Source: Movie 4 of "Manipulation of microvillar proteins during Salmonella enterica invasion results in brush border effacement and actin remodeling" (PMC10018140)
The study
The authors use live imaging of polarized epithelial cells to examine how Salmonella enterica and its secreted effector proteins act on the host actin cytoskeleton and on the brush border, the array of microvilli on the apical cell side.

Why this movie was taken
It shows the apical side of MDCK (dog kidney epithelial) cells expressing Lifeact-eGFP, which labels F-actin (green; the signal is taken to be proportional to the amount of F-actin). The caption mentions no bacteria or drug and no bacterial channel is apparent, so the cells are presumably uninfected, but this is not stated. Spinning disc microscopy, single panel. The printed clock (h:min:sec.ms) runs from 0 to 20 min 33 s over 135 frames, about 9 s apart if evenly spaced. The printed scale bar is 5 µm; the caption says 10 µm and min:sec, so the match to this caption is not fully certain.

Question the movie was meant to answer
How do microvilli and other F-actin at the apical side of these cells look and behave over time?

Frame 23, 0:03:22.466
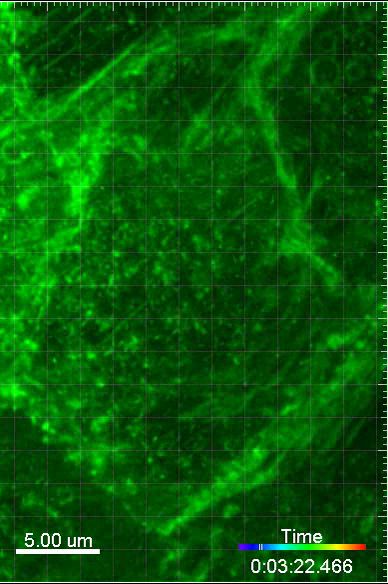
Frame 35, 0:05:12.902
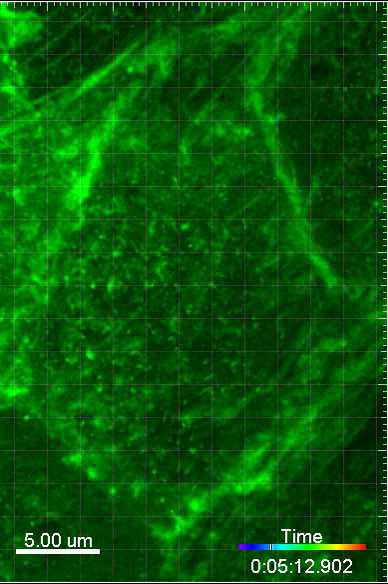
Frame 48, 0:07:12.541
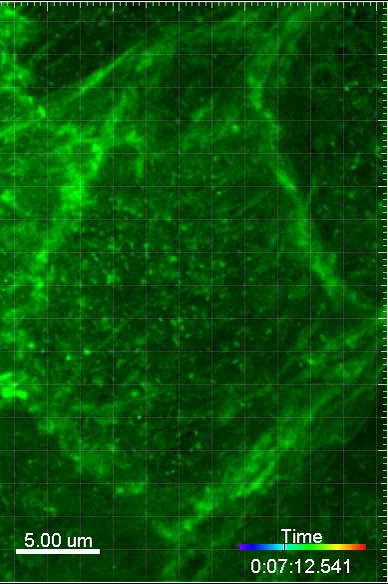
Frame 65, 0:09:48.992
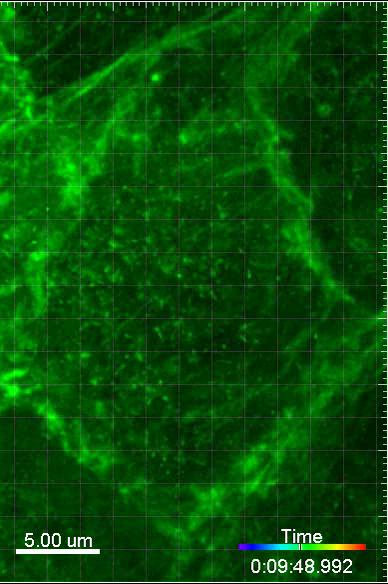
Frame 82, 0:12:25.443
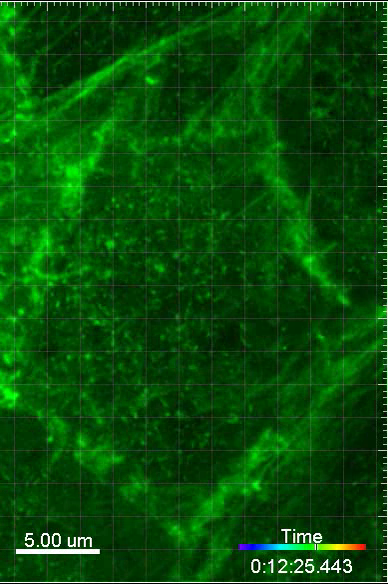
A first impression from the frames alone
Actin rings recur at nearly the same place in the left neighbour about 15 minutes apart. The frames show a thin Lifeact ring in the left neighbour at 3:22-4:36 and another from about 18:42 to 20:33, within roughly half a micrometre of each other by eye. Fainter circles lie near this site in between (6:54, 8:44, 10:25). The late ring has a dark interior and a spotted rim at 20:14, and its centre may creep toward the junction. The notes treated these as separate rings. Inference: one lasting compartment, such as a vacuole, apical invagination or lateral lumen, may be repeatedly wrapped in actin, or the cortex may hold a fixed site that produces rings. In secretory cells, actin coats are known to form and disperse on fused vesicles, but no membrane is labelled here. A matching rim that comes and goes in the upper right neighbour makes a shared process worth testing.

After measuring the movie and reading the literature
Actin rims change on dark bodies near junctions
In one movie of kidney cells, two actin rings really do appear about 15 minutes apart at almost the same spot, but nothing shows that they are the same body; of two dark round bodies followed through a rim change, one lost a rim and one gained one, and movement in and out of focus is not excluded.

The tests this finding most needs cannot be run here: there is no membrane or fluid label, no depth series and no second comparable movie. The numbers also speak partly against it.

The reader saw a ring in the left neighbour at 3:22-4:36 and another near the same place from 18:42 to the end, and asked whether one lasting body was wrapped in actin twice. The late ring is solid: it holds one place for 22 frames, against at most 8 in 45 control windows. The early ring is a clear circle by eye over about ten frames, but its score and its 3-frame unbroken run are no better than controls. The two lie 0.4-0.5 µm apart. The supposed creep toward the junction is absent.

The pair cannot be linked. A dark patch traces back from the late ring to about frame 73, but the link breaks at about frames 39-58, and other rings and dark bodies crowd the same area, sometimes side by side. By my rough estimate, a match this close is expected about one time in four. I put 'same body coated twice' at 15%.

A narrower statement has some support. I followed two dark bodies through a rim change. One, in the upper right neighbour, lost its rim at about frames 58-66 and stayed as a dark hole for over ten minutes, deeper than every control. The other, the late left body, gained its bright rim over one to two minutes around a hole of nearly steady depth. So one loss and one gain, and no clear full cycle in either.

Against an actin coat: before its rim, the left hole is no deeper than controls; the upper-right hole nearly fills at frame 60, so its identity is inferred; and without the rim its edge is shallower and its width larger, as a body moving in depth might give. Rings in the two cells overlap at times, and my detector allows one ring per frame, so it cannot prove independence. The control windows were not matched to the neighbours' cytoplasm. I leave depth or focus at about 35%.

The source paper's text passages, Figure S3 and data sheet do not report this. The nearest paper opened, PMC6023832, shows actin-coated and bare vacuoles side by side in stimulated pancreatic cells; coat gain (PMC3388092) and loss (PMC8590015) are also known. What remains new is only the setting, in two bodies of one movie. A membrane or fluid marker with fast z-stacks would decide.

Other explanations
1. Early and late rings are different bodies in a crowded area (about 80% for the pair; compatible with the best reading). FOR: at least four other ring positions in a patch of about 60 x 65 px; a circle of radius 8.5 px covers about 6% of it, so with five earlier positions one match this close is expected about one time in four (after-the-fact estimate). Two bodies coexist at f27-32 and f59-64. AGAINST: a dark patch near the late site from about f73.
2. Bodies or rims moving locally in depth, or small shared focus changes (about 35% for the rim changes). FOR: single view, z handling of this movie not stated although stacks at 0.30-0.35 µm are in Methods; edge slope and hole width change with the rim; partial overlap of rings in the two cells. AGAINST: left hole depth steady while its rim rises; upper-right hole deepest when rimless. No z data, so not excluded.
3. A fixed cortical site producing rings (about 5%): ring positions spread over about 1 µm and several coexist.
4. Compression, grid or noise (about 5% for the late and the f44-60 upper-right ring; much higher for the faint intermediate circles).
5. If real coats: endocytic vacuole, macropinosome, fused secretory vesicle or lateral lumen; not distinguishable here.

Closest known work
NEAREST OPENED: PMC6023832 (matched passages). Lifeact in stimulated pancreatic acinar cells: about 28% of endocytic vacuoles carry an actin coat, a third of those incomplete, the rest bare. Same: coated and bare round bodies side by side. Differs: stimulated acinar cells, fluid dye proves vacuoles; the passages read give no on-off timing.
PMC3388092 (matched passages): Lifeact-EGFP coats build on fused granules, time constant about 28 s. Same: rim grows around an existing body. Differs: triggered secretion.
PMC8590015 (matched passages): macropinosomes in RPE1 cells shed an actin coat and persist. Same: rim lost, vesicle kept.
PMC11183102 (matched passages): same group, fluid uptake in MDCK; no rings in those passages.
PMC5056443 (abstract only): actin cycling on mitochondria.
From memory, not opened: Yam and Theriot 2004, repeated actin cycles on epithelial phagosomes; not returned by searches. It may already cover repeated coating.
LEFT AS NEW: only the setting, unstimulated and presumably uninfected MDCK cells, in 2 bodies of 1 movie.

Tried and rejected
First drift estimate was zero because of the printed grid, redone. Gain 1.8 saturated the left neighbour. First detector run gave no output. Whole-field linking at 0.45 found 11 tracks, mostly upper right, including the late left ring (f119-134) but not the early left ring. The kymograph shows a dark band at x 12-28 from about f72 but no unbroken line back to the early ring. Dropped from my first draft: that ring asynchrony is shown by the run list (the detector allows one ring per frame), and that hole radius is constant (half-depth radius is not). Rejected: creep to the junction; one constant rim. Not run: z-stacks, membrane or fluid label, matched controls within neighbour cytoplasm, a test of synchrony.

